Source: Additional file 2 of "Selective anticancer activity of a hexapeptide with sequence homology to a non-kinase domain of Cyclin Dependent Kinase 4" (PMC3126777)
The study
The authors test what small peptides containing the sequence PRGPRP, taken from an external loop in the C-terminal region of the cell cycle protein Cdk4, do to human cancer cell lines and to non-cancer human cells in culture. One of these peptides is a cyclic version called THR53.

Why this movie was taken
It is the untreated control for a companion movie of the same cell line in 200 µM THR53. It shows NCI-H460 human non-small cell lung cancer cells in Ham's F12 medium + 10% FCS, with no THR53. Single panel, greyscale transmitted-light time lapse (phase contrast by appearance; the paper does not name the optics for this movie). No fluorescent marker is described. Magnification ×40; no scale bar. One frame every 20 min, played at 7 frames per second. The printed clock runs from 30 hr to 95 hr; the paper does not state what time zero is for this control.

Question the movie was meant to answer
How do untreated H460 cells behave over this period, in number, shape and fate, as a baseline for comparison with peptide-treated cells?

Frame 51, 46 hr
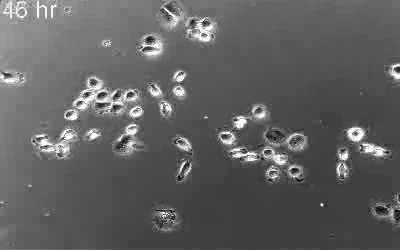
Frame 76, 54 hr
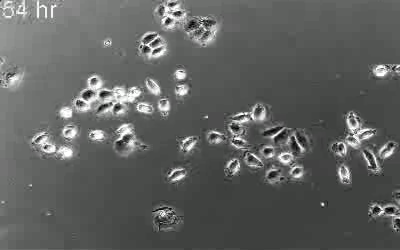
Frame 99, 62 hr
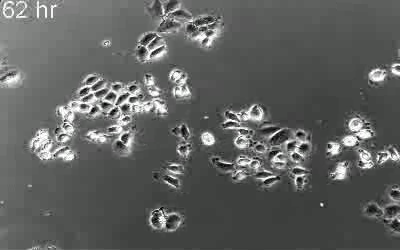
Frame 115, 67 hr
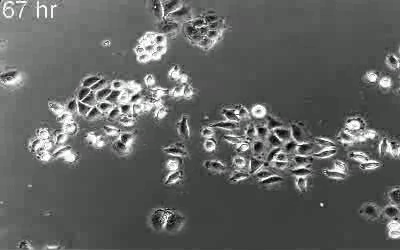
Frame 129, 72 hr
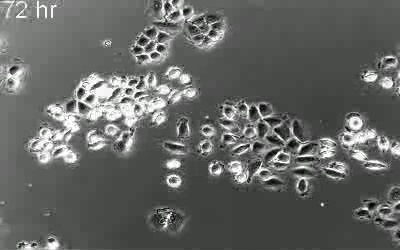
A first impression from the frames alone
Probable spontaneous cytokinesis failure followed by a long stay outside the dividing pool. The cell rounds at about 39 hr and is two-lobed near 40 hr. By 41 hr it respreads as one broad body with two dark centres and regrows a thin process in a new direction. Neighbours then divide about three times while no rounding or division of this body is resolved. From about 82-88 hr only one rounded dark body is clear, so the second centre may have been covered or may have been an overlying daughter. If it is binucleate, this could be a natural example of tetraploid arrest in untreated cells, and a background rate that the peptide experiment should subtract. The arrest mechanism (for example p53/p21) is inference.

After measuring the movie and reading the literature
Two halves of one cell stop dividing
In an untreated lung cancer culture one cell split into two halves that looked poorly separated for hours, drew apart only much later and showed no clear further division for about two days, and the movie cannot settle whether they were two paused sisters or one cell that first failed to split.

The test that would decide this, counting nuclei or seeing the membrane, cannot be made in this movie. The finding also rests on one mother cell.

That untreated H460 cell, with a long process, rounds at about 38-39 hr, becomes two-lobed, and respreads under one outline with two dark centres. It later grows a process in a new direction. The lower half does not round again through frame 200, about 55 hours, while three neighbouring colonies divide at intervals of about 15-27 hours. The upper half shows no division up to about frame 160; a brightening at frames 175-189 in a crowded edge cannot be read with certainty. So the long pause is clear for one of two halves and probable for the other.

Was this failed cytokinesis? The evidence is split. For it, the boundary between the halves is very weak (13-18 grey levels) for about 8 hours. In four of four pairs whose mitosis falls in the movie and could be measured, the boundary is strong at once (118-150; never below 75). One pair in the field does start weak and later divides normally, but it was born before the movie began. Against lasting failure, the target's boundary strengthens to 62-66 by frames 90-105 and to 107-120 after frame 154, within the normal range. The centres also move from about 7 to about 13 pixels apart without another mitosis. The second centre is not obviously lost at 82-88 hr; one stays at the same place, although crowding makes its late identity likely rather than certain.

Three readings survive: two sisters that overlapped or were tightly pressed (about 50%), a late-closing or regressed furrow that separated hours later (25%), and a lasting binucleate cell with a sheet cell mistaken for its second half (20%). Artefact takes the rest.

The pause itself does not prove failed division. Another cell, at about (258,111), waits at least 37 hours and then divides. The treated H460 movie gave no clear equal, but its cells vacuolate and die.

The paper describes normal repeated divisions in this control and neither its passages nor the figures opened report such a cell. Spontaneous quiescence is published for a panel of lung cancer lines including H460, and failed H460 division is published after integrin silencing. What remains new is one unlabelled example combining weak early separation, late parting and a two-day pause. Cause, ploidy, quiescence and p53/p21 are untested, and one cell sets no background rate.

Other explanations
1. Furrow regression, or a long-lived open bridge, with separation many hours later and no new mitosis; about 25%. For: weak early boundary unlike 4 of 4 controls; late separation. Against: no nuclei or bridge resolved; overlap would look alike.
2. Lasting cytokinesis failure giving a binucleate tetraploid that stays arrested (first reader); about 20%. For: weak boundary for about 8 h, shared outline, no division. It requires the late upper body to be a different sheet cell, or the bright gap to be a halo; crowding after frame 120 allows this. Against: continuous upper position at (123-126,134-137) and a boundary already at 62-66 by frames 90-105, before most crowding.
3. Codec, focus or tracking artefact explaining the two centres; about 5%. Against: visible by eye across keyframe intervals.
Separate from these: the upper half divided unseen at frames 175-189, about 10%. Its brightening lasts about 5 h and no pair follows.

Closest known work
Nearest: PMC11876327 (opened): spontaneous quiescence in untreated NSCLC lines, NCI-H460 in the panel; 1-47% EdU-negative over 24 h across lines; H460 p21 knockout reduced the quiescent fraction. Same: untreated NSCLC cells out of cycle. Differs: stains and reporters; live traces in H1944 and A549; no poorly separated pair.
PMC3742740 (opened): NCI-H460 daughters fuse in telophase after alpha5-integrin silencing; control-silenced cells divided normally. Same line and similar shape of event; differs in being induced and followed for only 4 h.
PMC554097 (opened): without damaging drug treatment, cytokinesis failure did not arrest human fibroblasts; different cells.
PMC8703172, PMC5364389 and PMC4224386: search openings only; spontaneous quiescence, p21 arrest after S-phase damage, p53-linked tetraploid arrest.
Left as new: one unlabelled H460 example of a weak boundary, late separation and a two-day pause together.

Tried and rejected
My first conclusion, that a weak early boundary is ordinary here, rested on pair A alone; measuring more pairs contradicted it (4 of 4 strong), so probabilities were lowered. Control kymographs in a check were misplaced and are not used. Pair B in a check was dropped because one track drifted away. The bright-fraction test misses some true divisions. An earlier coordinate for the paused control cell was wrong; it is about (258,111). Searches for H460 lineage tracking and NSCLC daughter fusion found nothing closer. No background rate was estimated from one cell.

